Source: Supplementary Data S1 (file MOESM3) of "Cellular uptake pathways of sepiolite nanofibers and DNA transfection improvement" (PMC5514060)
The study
The authors put sepiolite, a natural fibrous magnesium silicate clay, in contact with cultured mammalian cells and study how the fibers interact with the cells, using fluorescence and confocal microscopy, time-lapse video, flow cytometry and electron microscopy. They also test sepiolite as a DNA carrier.

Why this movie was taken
To follow fibers and living cells over time. Green is most likely the weak natural fluorescence of sepiolite itself (no dye or fluorescent protein is described for it); grey is a transmitted-light image of the cells, probably phase contrast. Single panel. The cell line is not stated for the movie; it is probably V79 Chinese hamster cells, but U2OS human cells were also used in the study. Sepiolite dose and frame interval are not given. A small clock is printed under the scale bar but is hard to read. Scale bar 5 µm.

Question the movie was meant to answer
Where are the sepiolite fibers relative to the cells, and does this change over time?

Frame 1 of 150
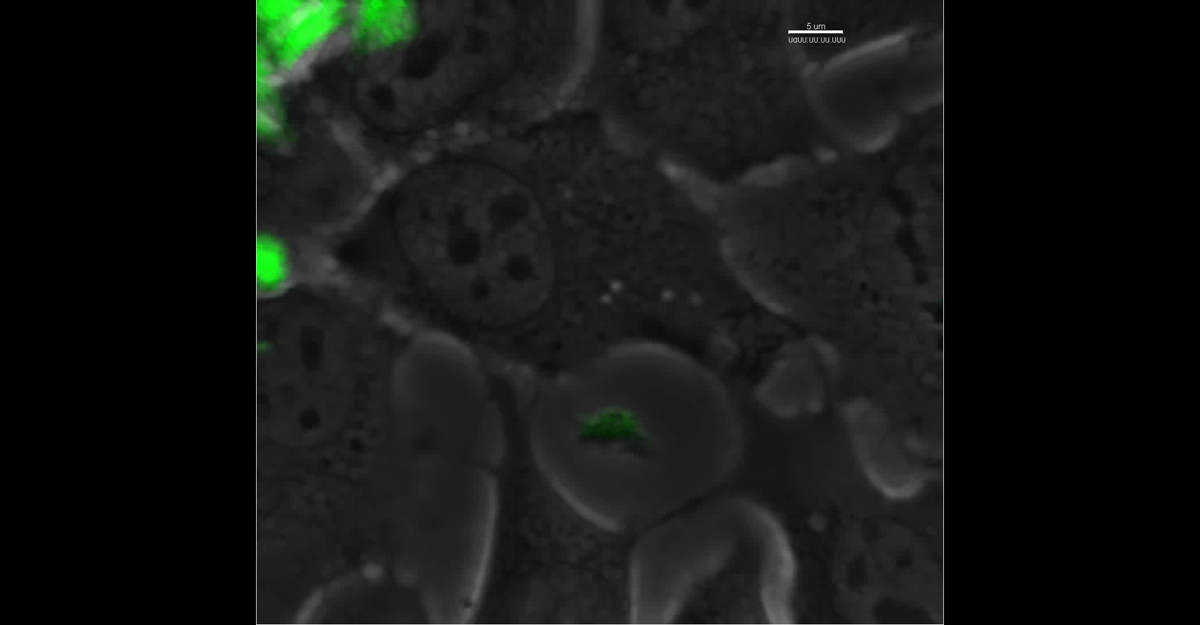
These are living adherent mammalian cells, spread in a nearly continuous layer and exposed to sepiolite. Each is bounded by a plasma membrane backed by actin, which continually ruffles, retracts and takes in fluid and particles. A clay fiber meeting it might stay outside, stick to the surface, be engulfed by endocytosis or macropinocytosis, or perhaps cross the membrane directly. Single sepiolite fibers are generally too thin to resolve, so the fluorescence here, probably the clay's own, mostly reports bundles and aggregates. The movie asks where these sit and whether cells move or internalize them.

At the start the cells look healthy and in interphase: the central cell has a smooth oval nucleus about 14 µm across with several dark nucleoli, and its cytoplasm is granular with small vesicles or droplets. Neighbours meet along thin, bright, beaded margins. The smooth, halo-rimmed areas are probably cell-free gaps, though the round one could be a rounded cell.

Most sepiolite lies in large clumps beside or over cells at one edge of the field. A compact, bright mass sits where cell margins converge, and a dimmer, ragged aggregate lies within the round area. The central cell's nucleus and cytoplasm show no detectable signal. One image plane cannot separate attached from internalized fibers.

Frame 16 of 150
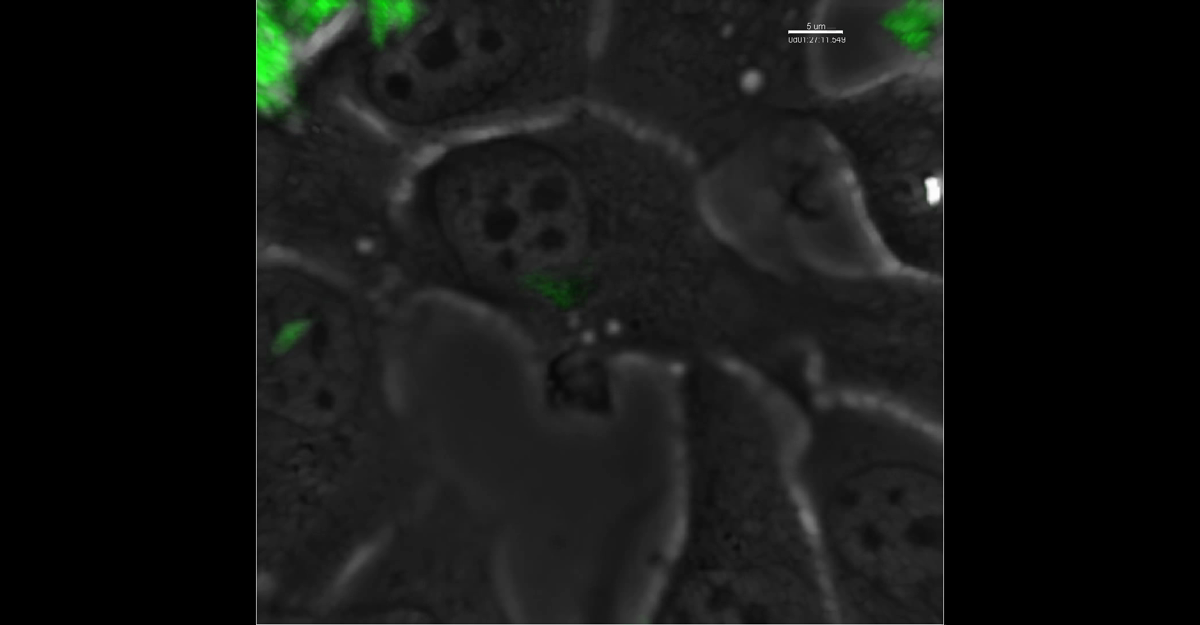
The cells are remodelling their edges and appear to be gathering sepiolite from the bare substrate. Below the central cell, the cytoplasm separating the smooth areas thinned into strands and withdrew, leaving one broad opening, so the "round area" was a cell-free gap rather than a rounded cell.

Its ragged aggregate stayed in the gap for about an hour by the clock. Within roughly ten minutes, a compact fluorescent particle then appeared at the central cell's margin, and a dim patch now overlaps the lower rim of its nucleus. If this is the same aggregate, it travelled about 10 µm inward, probably carried by adhesion and actin rearward flow, with or without engulfment. The dimming could simply be tilting or defocus.

A neighbour shows a similar streak shifting inward from the field edge to overlie its nucleus. Overlap does not establish nuclear entry. The compact mass at the converging margins has left view, and another aggregate has appeared in the upper gap, so some clay is still mobile outside cells.

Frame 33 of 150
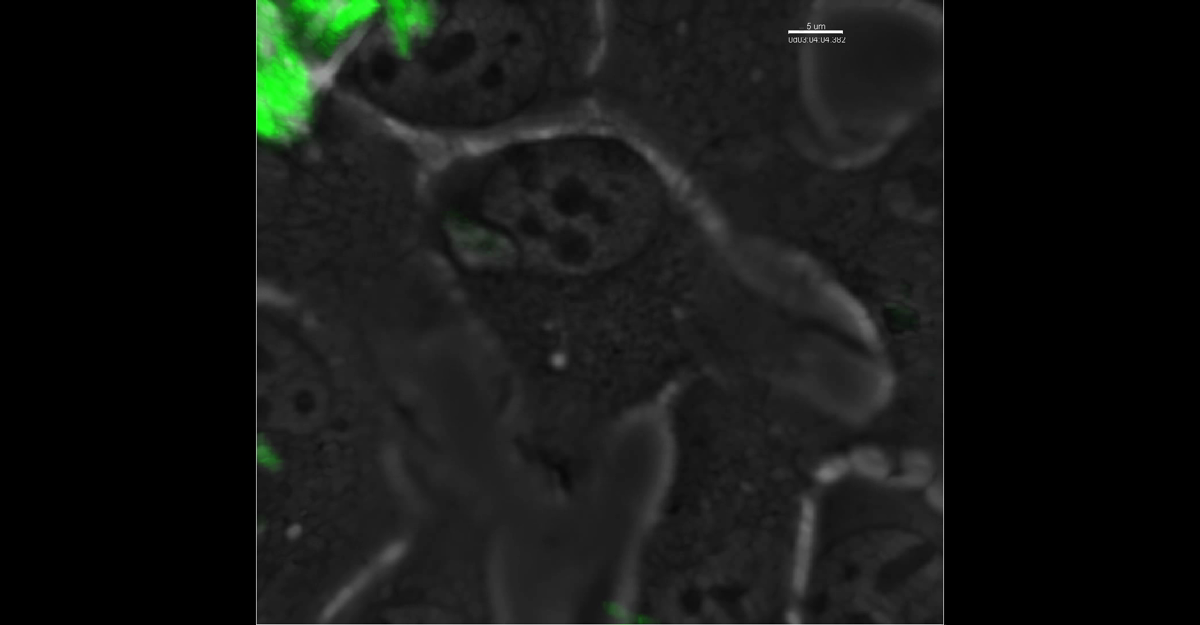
The central cell has kept its sepiolite for more than an hour and a half and now holds it against the nucleus, in what is probably an enclosed compartment. The aggregate shifted from beneath the nucleus to its side while the nucleus elongated and its nucleoli changed arrangement, perhaps because it rotated. It now lies in a sharply outlined pocket, and the nuclear edge curves inward around it. That favours cargo pressing on the nuclear envelope from the cytoplasm, as in a large endosome or macropinosome, over entry into the nucleus. A deep surface fold could look similar. The fluorescence brightened, then faded while the body stayed visible, so tilt or focus is likelier than dissolution.

In the neighbour, the streak that overlay the nucleus has separated from it, which also argues against nuclear entry there. Meanwhile the cells are spreading: one opening beside the central cell closed as another formed, and cytoplasm is advancing into the lower gap. The large clumps remain at the edge.

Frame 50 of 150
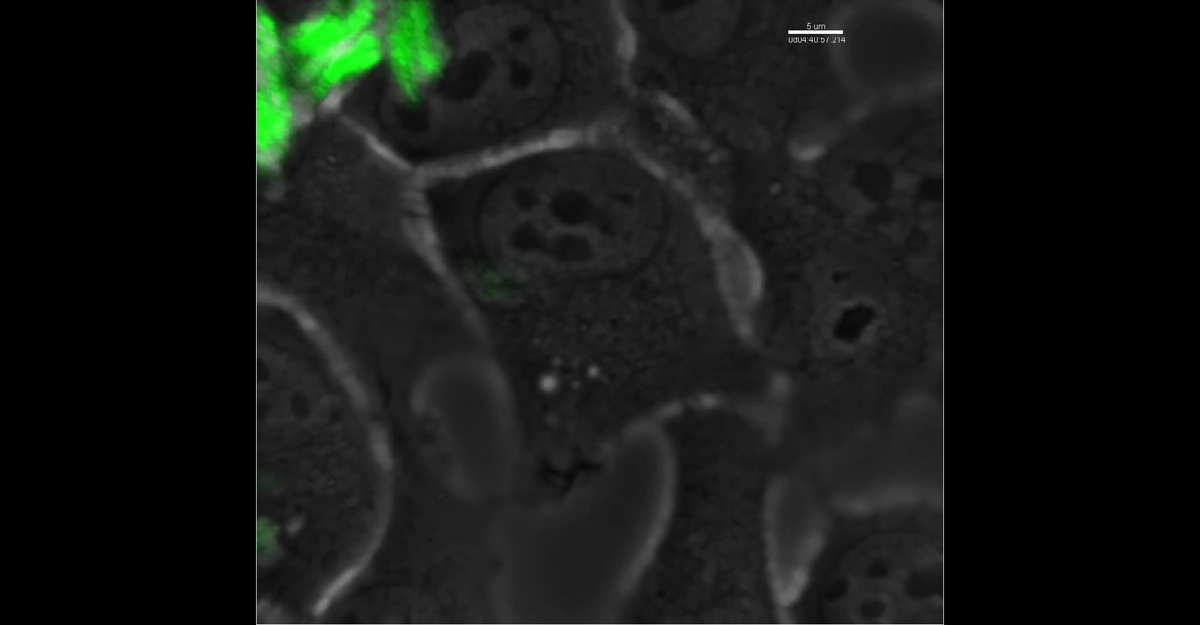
The central cell is repositioning its sepiolite along the nuclear surface without, as far as this plane shows, taking it inside. Over about 97 minutes the aggregate edged up the nuclear flank and then, after about an hour, slid back down, ending roughly 4–5 µm from its starting place, just below the nucleus. The indented nuclear edge regained a smooth oval. That reversible dent supports cytoplasmic cargo pressing on the envelope. The sharp pocket outline is gone and the signal is dim and patchy, but focus or loosening of the bundle could explain this; it does not demonstrate endosomal escape.

In the upper neighbour, the large clumps advanced about 4–5 µm, mostly late, as its nucleus turned and shifted by a similar amount. The cell is probably dragging clay bound to its surface. The right-hand neighbour carries a dark, haloed body, faintly fluorescent earlier, perhaps defocused clay or a vacuole.

Cell contacts are also remodelling: the gap beside the central cell sealed into a seam, which later partly reopened, while its opposite margin loosened and then re-formed as a sharp three-cell junction.

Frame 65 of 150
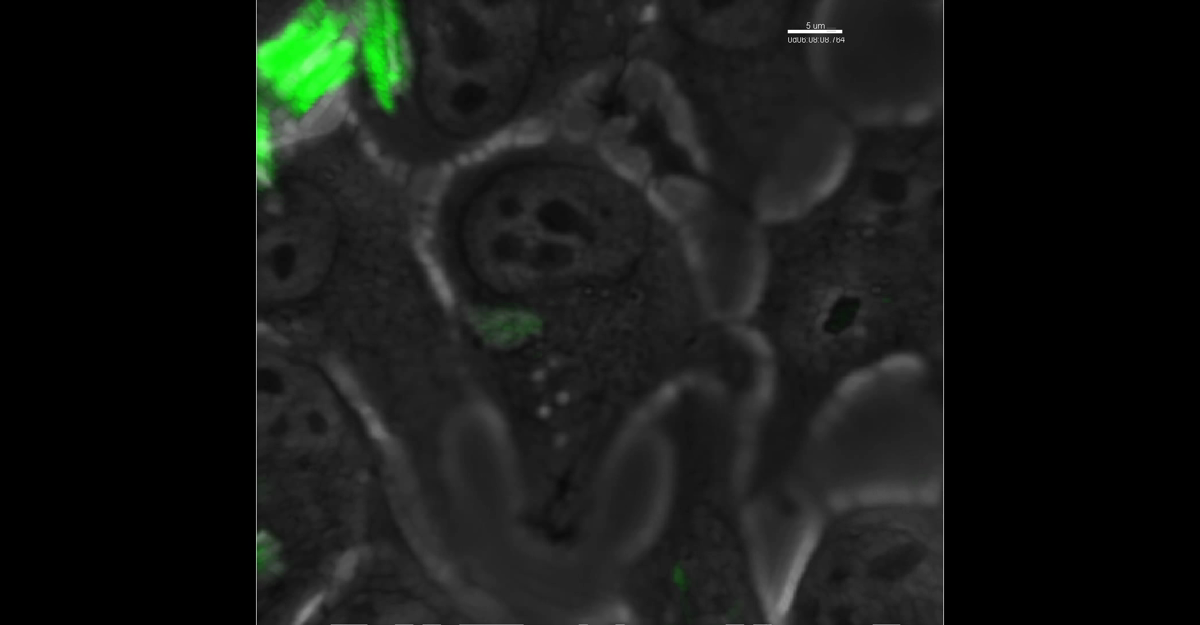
The central cell is spreading into the lower gap while keeping its sepiolite in the cytoplasm. Over about 87 minutes its dark, ragged front, probably a ruffling lamella, advanced roughly 6 µm and indented the gap into two lobes. The aggregate moved about 4 µm toward that front and now lies clear of the nucleus. This separation further argues against nuclear entry. Its renewed brightness and fibrous texture favor earlier defocus over dispersal. Nearby round, bright vesicles have rearranged; they may be macropinosomes formed at the ruffles, but none visibly carries clay.

The right-hand neighbour's angular dark body turned and is faintly fluorescent again, which favors clay over an empty vacuole. A small fluorescent particle also persists over the lower cell. The large clumps shifted back about 2.5 µm, roughly with the adjacent nuclei, so cell-layer movement or stage drift may explain it. Meanwhile the central cell's right-hand contacts opened into gaps, and its upper left margin stayed tethered by beaded bridges.

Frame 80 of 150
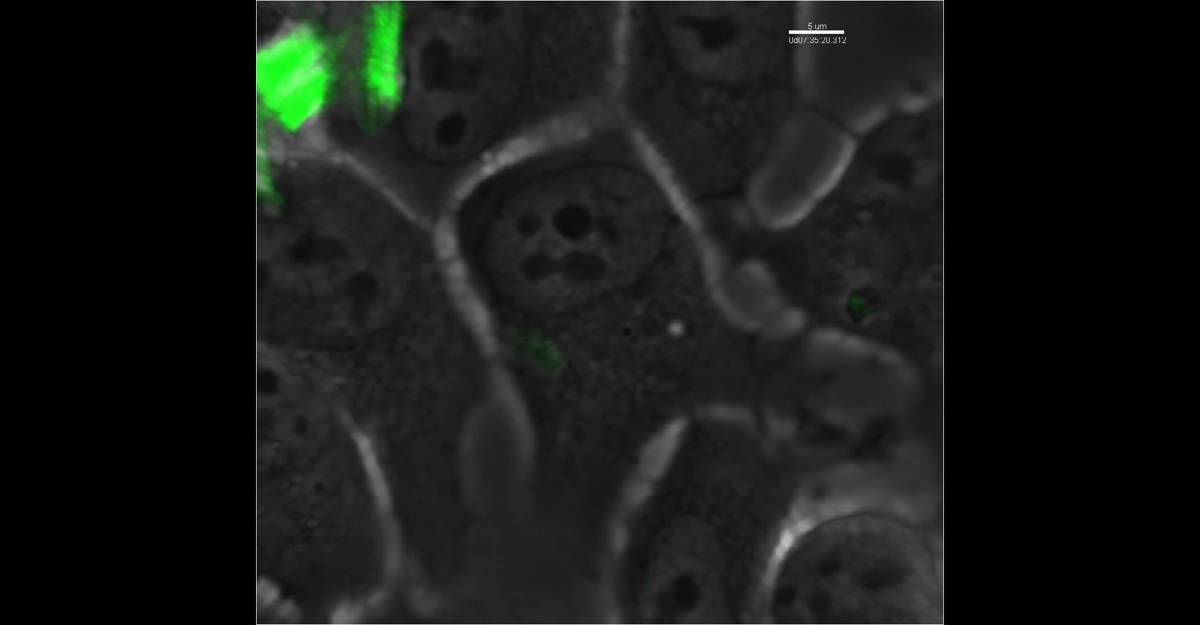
The central cell is redirecting its spreading while keeping its sepiolite in the cytoplasm. Over about 87 minutes its ragged ruffles left the lower gap, and similar ones then appeared at its lower right margin, crowding the smooth gap there. That suggests actin-driven protrusion switched sides. Along its upper right margin the openings closed from the top downward into a continuous seam, and a sharp three-cell junction now marks the upper left corner. Renewed adhesion probably helps, but adhesion proteins are unlabelled. A lower neighbour also moved in, narrowing the gap's right lobe.

The aggregate moved about 3.5 µm with the similarly shifting nucleus, so it was probably carried by the cell rather than transported independently. Its late dimming coincided with altered outlines of the large clumps, favouring a focus change over clay loss. The right-hand neighbour's dark body now looks smaller and rounder, with fluorescence inside a dark rim, consistent with clay in a vacuole. The small particle over the lower cell disappeared early; its fate is unknown.

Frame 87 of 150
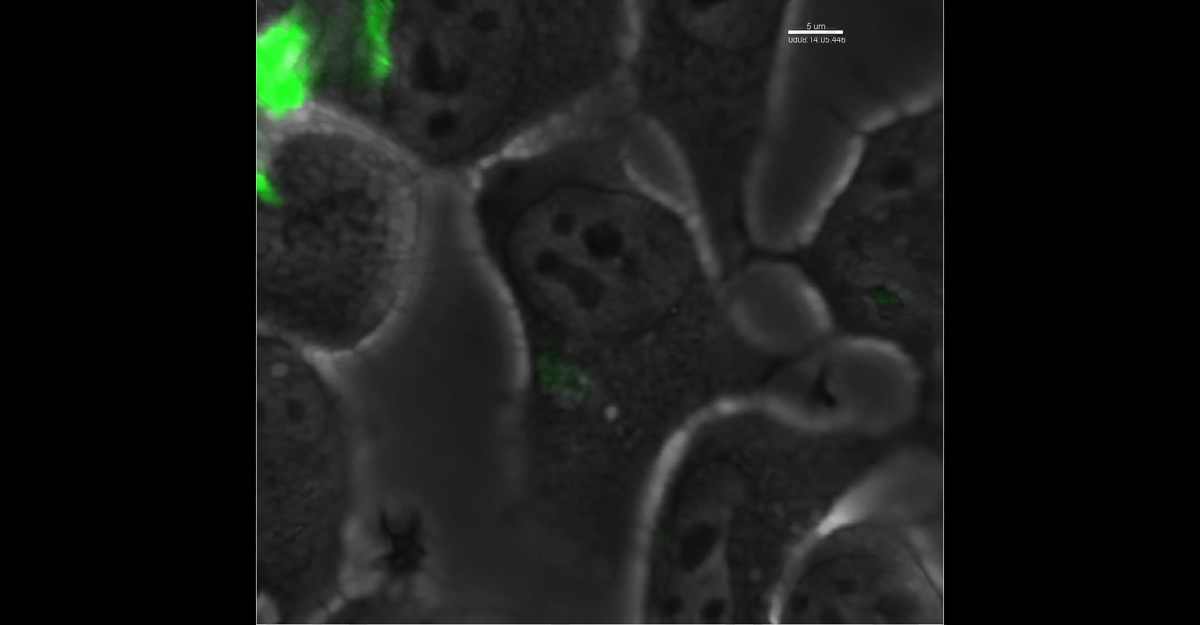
The left-hand neighbour is rounding up, probably to enter mitosis. By the clock, its already blurred nucleoli and nuclear outline faded to faint patches within about 10 minutes and were gone by about 20; within about 39 minutes of the start its margin had pulled back into a smooth arc around granular cytoplasm. In other cells, cyclin B-CDK1 drives nucleolar and nuclear-envelope breakdown while cortical actomyosin contraction and internal hydrostatic pressure round the cell (PMC4148660). Chromosomes are not resolved here, so detachment or stress remains possible, though no blebbing is visible. A sepiolite streak still overlies its outer edge, so visible clay has not prevented rounding; division remains unproven.

This retraction turned the narrow seam with the central cell into a wide gap joining the lower opening. The central cell's nucleus and aggregate shifted together about 3 µm away from the rounding cell, perhaps as tension across the contact was released, leaving the aggregate cytoplasmic. The right-hand neighbour's dark body lost and regained fluorescence while changing shape, suggesting tumbling or defocus rather than clay loss.

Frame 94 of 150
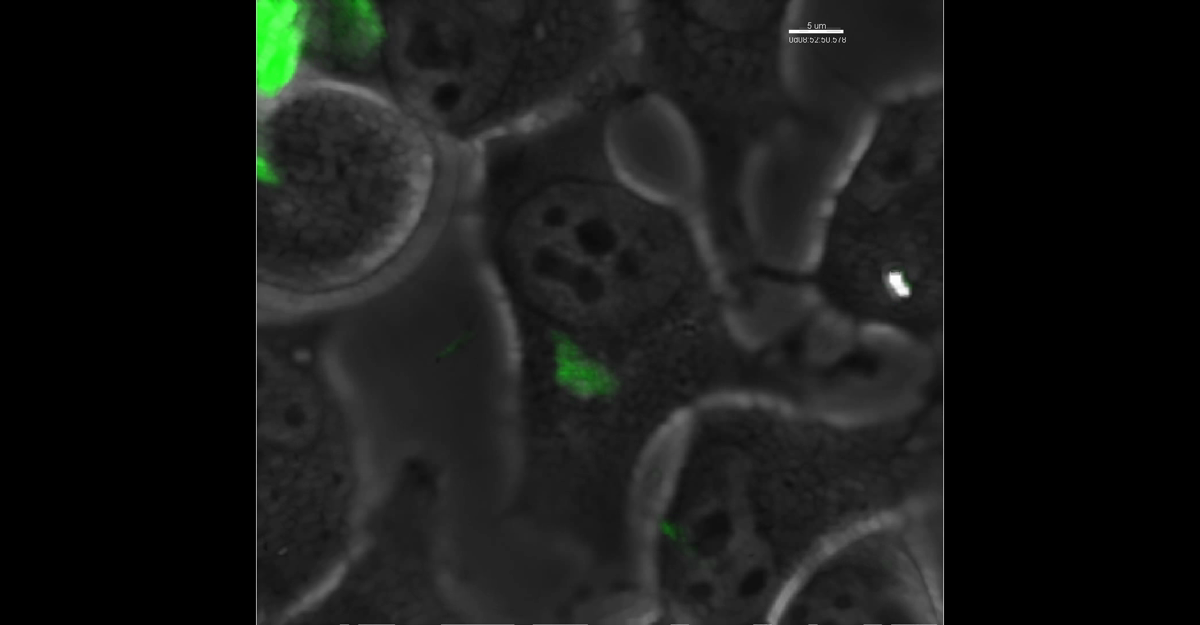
The left-hand neighbour has completed its rounding and now appears held in that state. Within about 10 minutes it peeled away from the cell below; for the rest of this 39-minute interval it kept a smooth, haloed outline with granular contents and no visible nucleus. The lack of blebs or shrinkage favours mitosis over death, but no metaphase plate or furrow is visible, so a stressed or arrested cell is possible. Its sepiolite streak still overlaps it.

Neighbouring cells are moving into the freed space: the central cell's upper left edge pushed a lamella toward the rounded cell, and cytoplasm advanced into the lower gap. The central aggregate stayed cytoplasmic and brightened, supporting earlier defocus over loss.

The right-hand neighbour's body flashed strongly in transmitted light, dimmed and flashed again, as a refractile mineral tumbling in a vacuole might. A fluorescent particle appeared beside the lower cell's nucleus, perhaps the one lost earlier, and a thin fiber appeared in the open gap, so some clay probably remains extracellular.

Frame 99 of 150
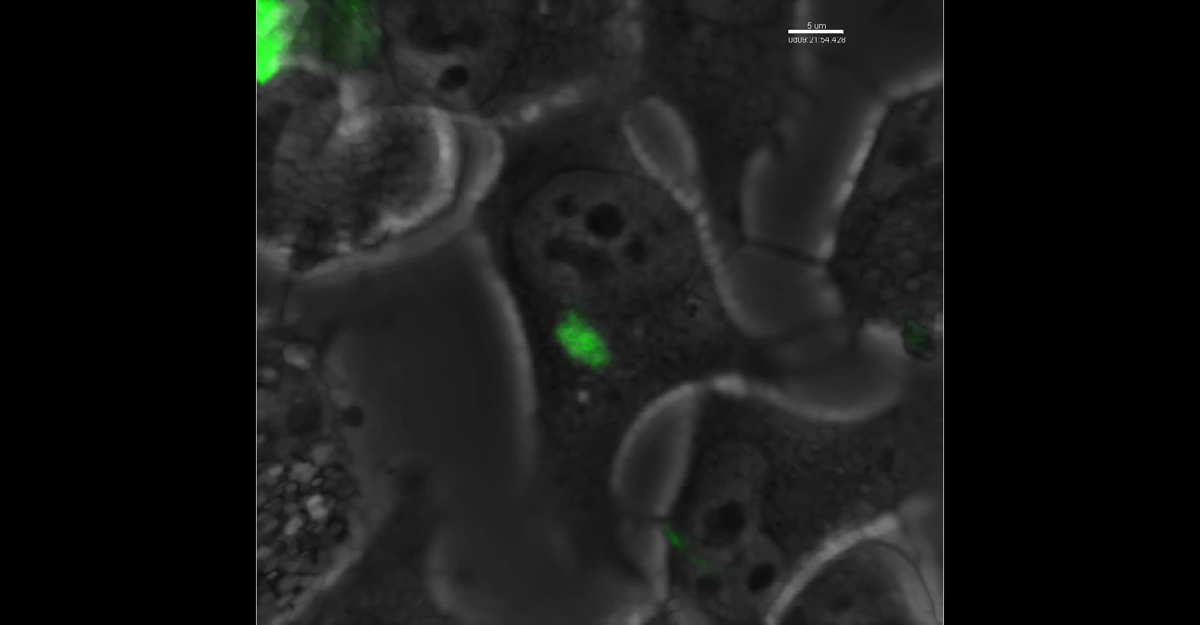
The rounded left-hand cell now appears to be dividing. It stayed smooth and round for about 20 minutes, then within the last 10 its lower edge drew up, it lengthened parallel to the open gap, and a bright cleft cut in from its upper side, with a broken outline roughly opposite. That fits a cytokinetic furrow, which in other cells is an actin-myosin ring closing after chromosome separation, and it weakens the idea of arrest. Without visible daughter nuclei, collapse remains possible. Its sepiolite streak dimmed and slipped out of view, so clay inheritance cannot be judged.

The lower left-hand neighbour has abruptly broken down. Ten minutes ago it had fine cytoplasm and a smooth nucleus with a nucleolus; now coarse, refractile vesicles fill the same outline and only a dark, irregular patch remains where the nucleus was. So sudden a change suggests lytic cell death or severe vacuolation, of unknown cause.

The central aggregate moved about 3 µm, in the same direction as the nucleus, and remains cytoplasmic. The right-hand neighbour's body lost its flash, regained fluorescence and moved about 5 µm, so that it now bulges, still rimmed, from the cell's lower margin. It could be a vacuole carried to the edge or clay on the surface.

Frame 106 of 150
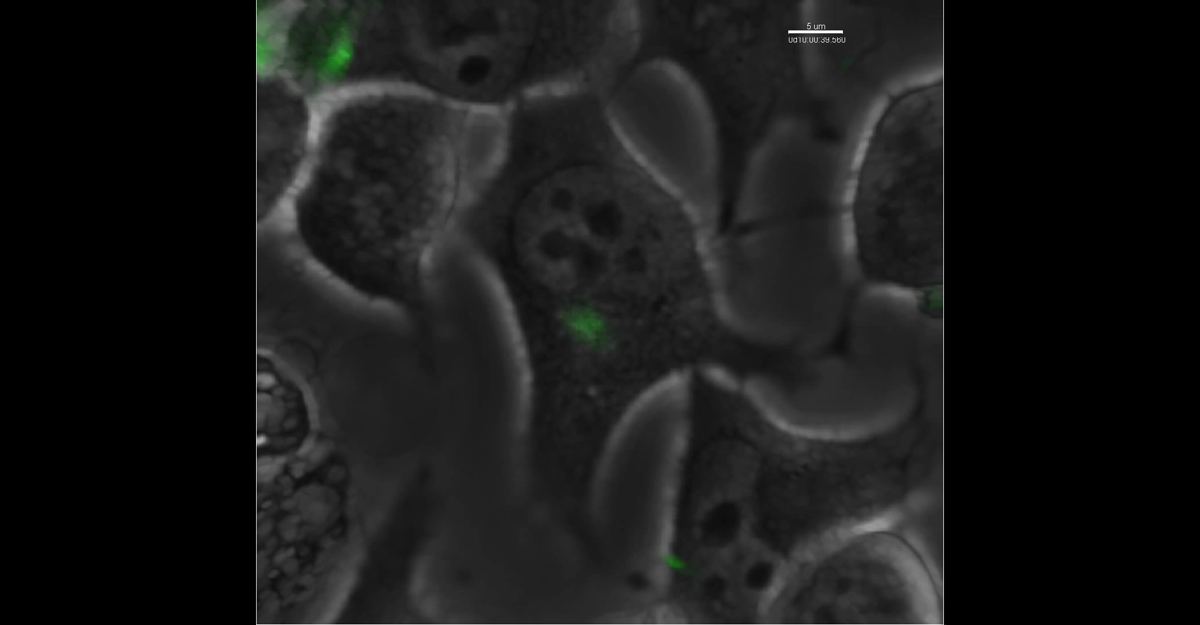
The left-hand cell has very likely divided, so the cleft was a cytokinetic furrow rather than collapse. Within about 10 minutes by the clock it ran right across, separating a daughter beside the central cell from a sister cut off by the field edge. The complete daughter bulged at its lower end, probably a bleb releasing cortical pressure, then reabsorbed the bulge and spread until its margin reached the central cell's. It shows no nucleus yet, and neither daughter shows internal clay fluorescence in this plane.

The lower left cell has probably died. Within 10 minutes a smooth, empty-looking sphere about 11 µm wide ballooned from it into the gap, and the vesicles in its body then froze in place while cytoplasm in living neighbours kept churning. Such ballooning is typical of lytic death in other cells (PMC12779560), though no viability marker confirms it.

The right-hand neighbour pulled back into a smooth, haloed arc, trailing thin strands, probably retraction fibers, and its nucleus faded; mitotic entry or stress could do this. Its clay body stayed at the rounded cell's outer edge instead of moving in with the cytoplasm.

The central aggregate moved about 1.5 µm to just below the nucleus and dimmed. Fibers appearing briefly in the gap suggest clay still drifting outside cells.

